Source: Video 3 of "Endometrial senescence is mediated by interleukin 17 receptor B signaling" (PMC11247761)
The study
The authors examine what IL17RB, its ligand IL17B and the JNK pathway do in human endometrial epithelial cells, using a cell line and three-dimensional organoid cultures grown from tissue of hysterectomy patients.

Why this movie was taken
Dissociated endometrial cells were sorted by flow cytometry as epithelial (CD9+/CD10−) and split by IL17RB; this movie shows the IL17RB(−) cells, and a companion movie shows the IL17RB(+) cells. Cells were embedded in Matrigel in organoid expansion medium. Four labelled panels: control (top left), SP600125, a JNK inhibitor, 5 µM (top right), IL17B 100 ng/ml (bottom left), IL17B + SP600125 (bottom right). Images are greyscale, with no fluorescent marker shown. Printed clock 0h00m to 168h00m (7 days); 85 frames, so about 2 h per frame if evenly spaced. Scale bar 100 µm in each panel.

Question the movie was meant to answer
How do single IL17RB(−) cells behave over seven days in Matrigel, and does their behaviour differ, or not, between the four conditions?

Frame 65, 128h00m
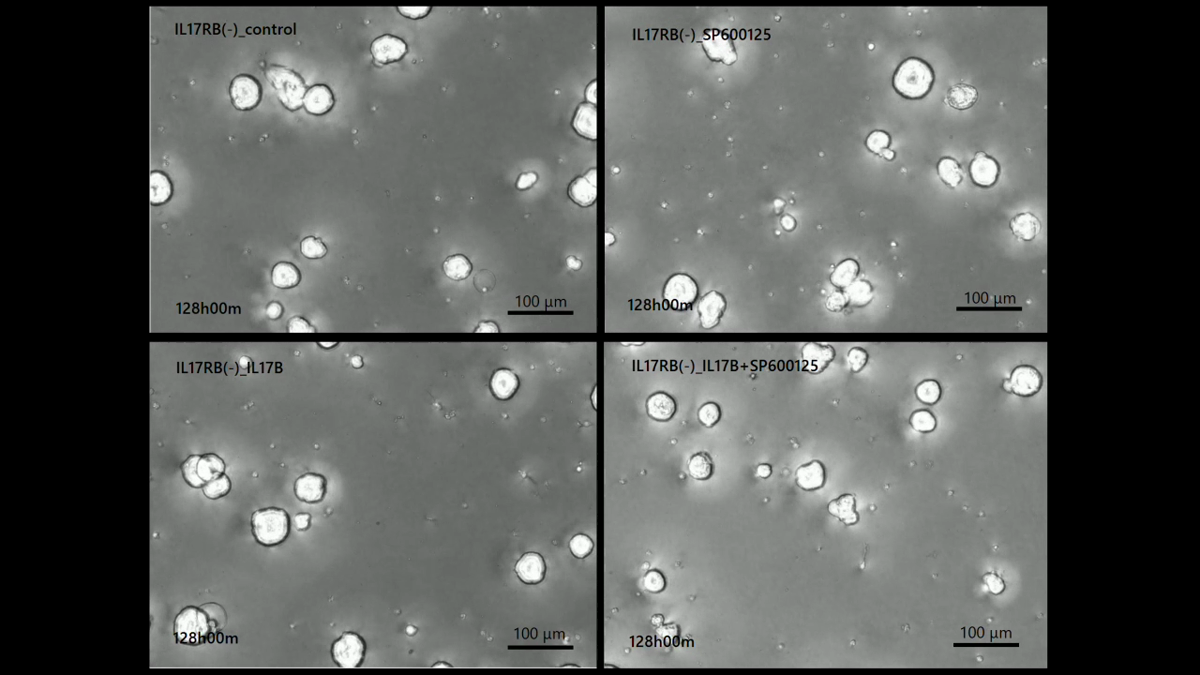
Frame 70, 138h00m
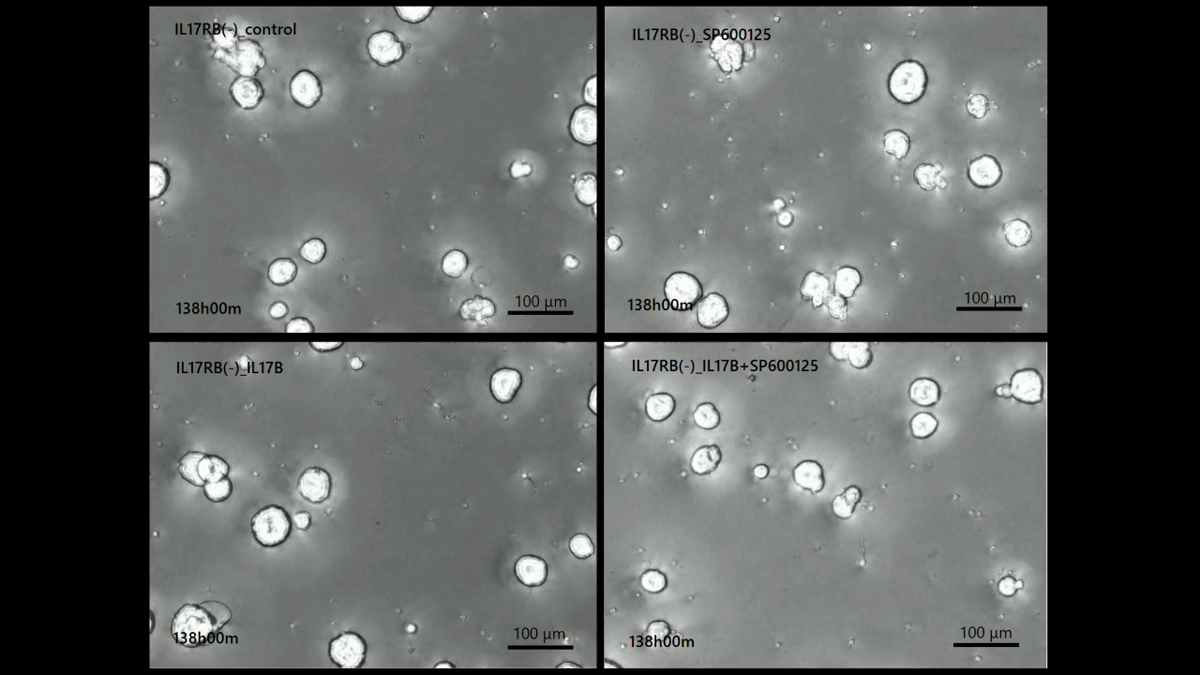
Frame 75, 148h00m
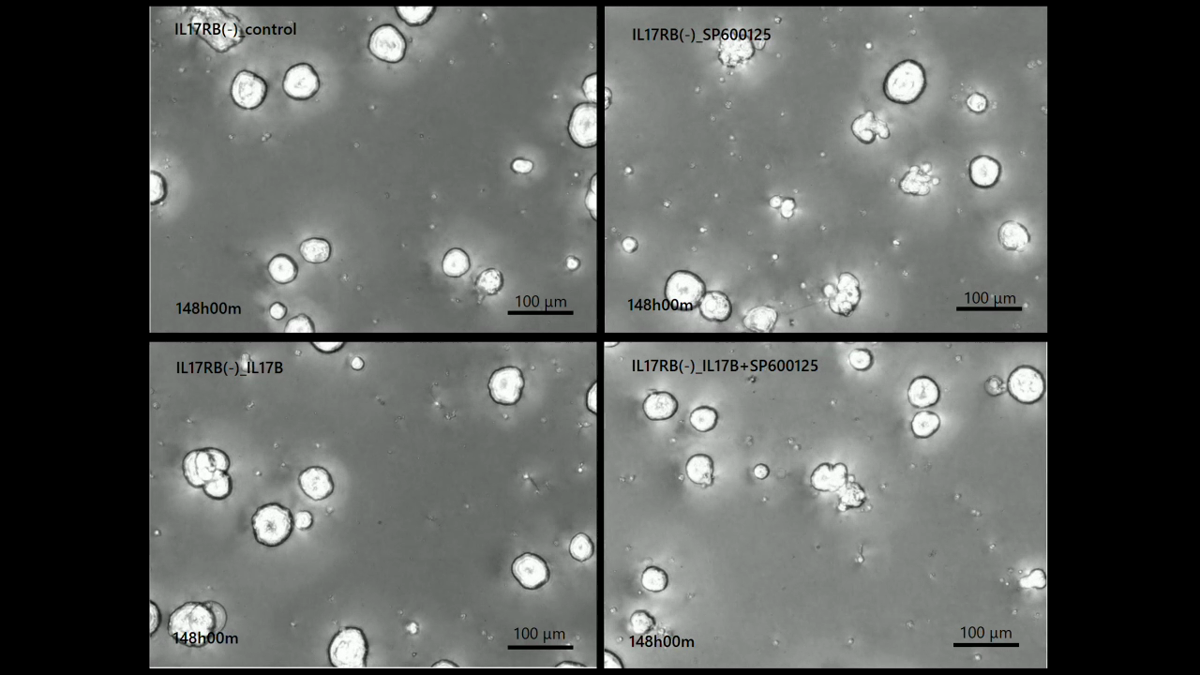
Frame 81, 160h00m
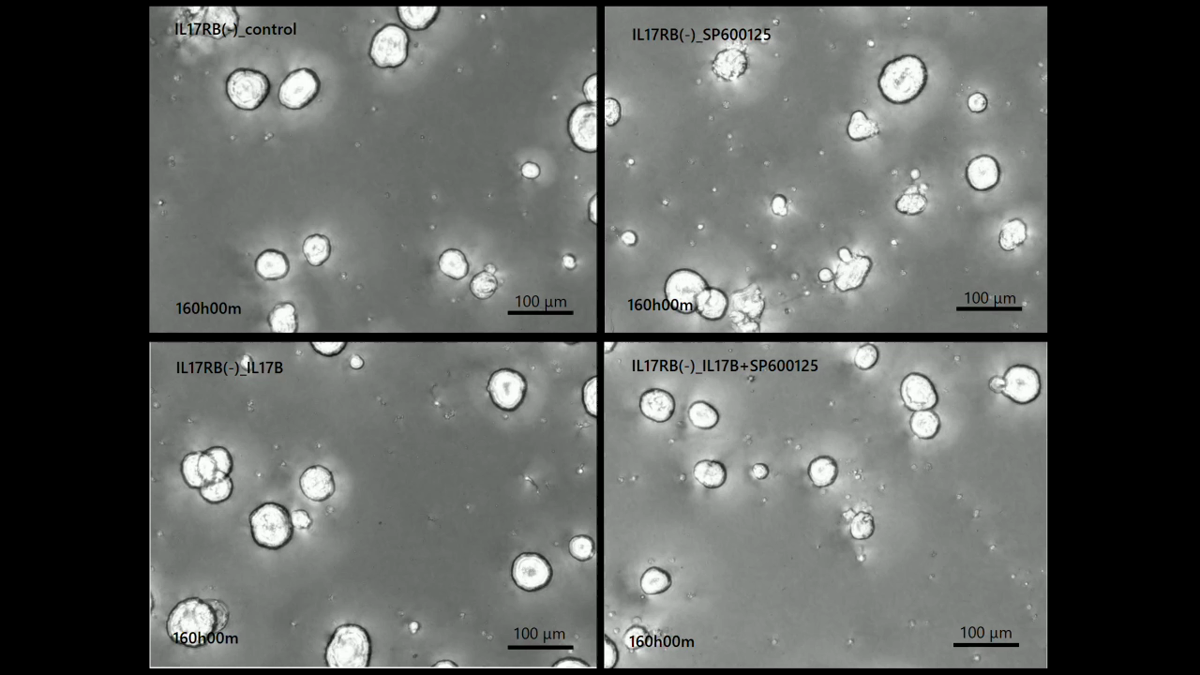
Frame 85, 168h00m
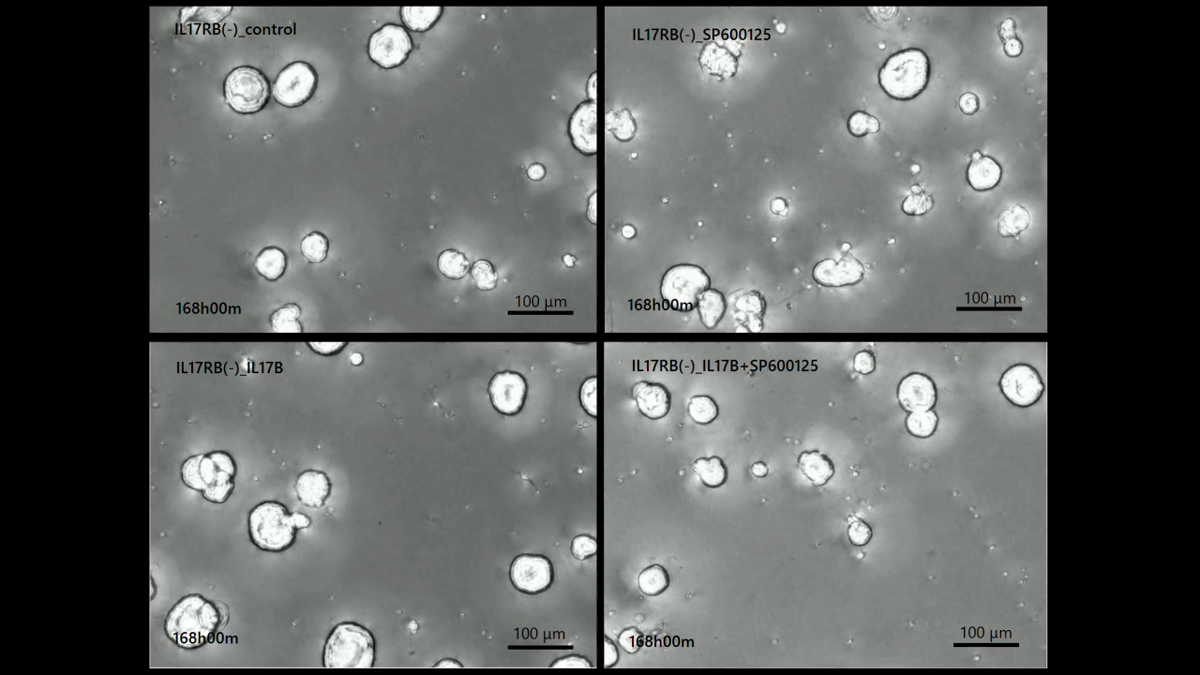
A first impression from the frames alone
A thin straight line in the gel seems to lie ahead of a crawling lobe before it sets off, then persists behind it. Seen: by 138 h a faint line runs from beside the three-lobed group in the direction that one lobe then takes. The lobe splits off from about 140 h and crawls about 100 µm. The line is still faintly visible between the departed lobe and the remaining mass at 148-162 h. My notes read it only as a possible track behind the lobe; its presence at 138 h suggests it came first. Known: in fibrous collagen, contracting cell groups align matrix between them and cells follow the aligned tracks; Matrigel is usually thought too non-fibrous for this. Inference: traction may have creased or aligned Matrigel, or exposed cell-secreted fibres, and so guided the lobe. A pre-existing gel crease or a thin cell process could look the same.

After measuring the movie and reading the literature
A thin line accompanies an escaping organoid lobe
In one event, a hair-thin line appears in front of a piece of endometrial organoid just before it breaks away and crawls off, and a line is also seen behind it, but the film cannot show whether the line is a track in the gel or part of the cells.

First, the limits: this is one event, in one panel, without any marker, cropped by the panel border. No test of cause or mechanism can be run on it.

When a piece of endometrial organoid breaks away and crawls through Matrigel, it might follow a track or make one. The first reader saw a thin line in the SP600125 panel that seemed to lie ahead of such a lobe and then to stay behind it.

A line is seen. At 138 h it runs at least about 55 µm from the lobe's lower-left edge to the panel border, above 163 random gel segments, and it is not detected at that site in the preceding frames. It precedes detachment. It does not demonstrably precede departure: the group's edge leaves its earlier range at 136 h, one frame before the line is detected, so the order is unsettled at 2-h sampling.

The line is not a fixed rail. It touches the lobe, lies at 48° and then 36°, and by 142 h only a short double spike is seen in front; at 140 h its fixed-line contrast only equals background. From 144 to 168 h a shallower line lies behind the lobe, shifting in roughly the direction of nearby debris. Two of nine hand fits failed or were weak, and the latest frames lack a background control. The lobe covers the site at 142 h, so whether the two lines are one is unknown.

I infer a leading protrusion and a wake of fibre or matrix (about 45%). Traction guidance stays possible (about 20%): two specks near the line separate by a third from 112 to 138 h, but that is only 14% above their 80 h spacing, a closer speck stays still, and large speck movements occur elsewhere. The medium lists a ROCK inhibitor, and Matrigel is reported as nearly linear, although endothelial cells can recruit it by force.

Neither of the two other movies shows the sequence. One has similar thin lines with moving elongated bodies, so an unseen elongated cell is a serious rival. The one other crawling cluster examined, in control, showed no long line in nine sampled frames.

The source paper uses the videos for organoid formation only; Fig. 5, Fig. S1 and the passages searched do not mention lines or crawling. Long contractile protrusions from spheroids are known, as are organoids crawling in Matrigel under ROCK inhibitor. What is left is a single unlabelled example in endometrial epithelial culture: real as an image feature, modest in interest, undecided in cause.

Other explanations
(1) Gel or secreted matrix put under tension before detachment, forming a strand that the lobe follows: about 20%. For: two specks near the line separate from 112 to 138 h; the lobe's net path (about 29°) runs roughly beside the line; the later line seems embedded. Against: the separation at 138 h is only 14% above its 80 h value; a speck 30 px away does not move and large speck movements are common elsewhere; the line's direction changes within 2 h; medium lists 10 µM Y-27632, a ROCK inhibitor; Matrigel is reported as nearly linear and barely plastic, though endothelial cells recruit it by force. (2) A separate elongated cell whose body is out of frame or focus: about 20%. For: Video 2 shows lines of this look with moving elongated bodies. Against: no body seen; the trailing line stays for a day. (3) Crease, scratch, focus or compression artefact: about 15%. Against: not detected at either site in the earlier frames sampled, no focus jump, visible in many frames; a crease made by the cells could not be excluded.

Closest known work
Nearest: PMC10605924 (opened): cancer spheroids extend 30-100 µm contractile protrusions that pull collagen inward while cells move outward. Same: thin line ahead of outward movement. Differs: cancer cells, collagen I. PMC6514079 (opened): about one in ten chick intestinal organoids crawl in Matrigel at 10-20 µm/h, not fully stopped by 10 µM Y-27632. Same: crawling in Matrigel, similar speed (here about 6-13 µm/h). The passages read describe no lines. PMC6327038 (opened): endothelial cells recruit Matrigel by force while forming networks, on top of the gel. PMC3972096 (opened): mammary cells align collagen; no strong alignment in 50% Matrigel. PMC7612859 (opened): Matrigel mostly linear, without striking plasticity. PMC7892880 (opened): endometrial stromal spheroids migrate directionally on collagen; epithelial 12Z spheroids send protrusions on Matrigel without directional migration. Left as new: only a single unlabelled example in primary endometrial epithelial culture in Matrigel of a line ahead of a detaching lobe and a line behind it.

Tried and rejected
Automatic ridge detection over all three movies fired throughout, including frame 1, so the frequency of such lines is unmeasured. Patch-based local displacement was too noisy: many patches failed and clipped panel edges gave false tracks. Whole-panel drift was mostly below 0.5 px per step, up to about 1.1 px late, so it does not explain the line or speck A. Fixed-line contrast failed at frame 74, was below background at 77 and equal to it at 71. The straight-line score missed the Video 2 arc at 72 h-type frames (1.7 at frame 72) although it is visible by eye, so the score can miss curved lines. A claim that the lobe was clearly already moving before the line was cut back: the edge exceeds its earlier range by one frame only. A frame-by-frame check of the control crawler was not run.

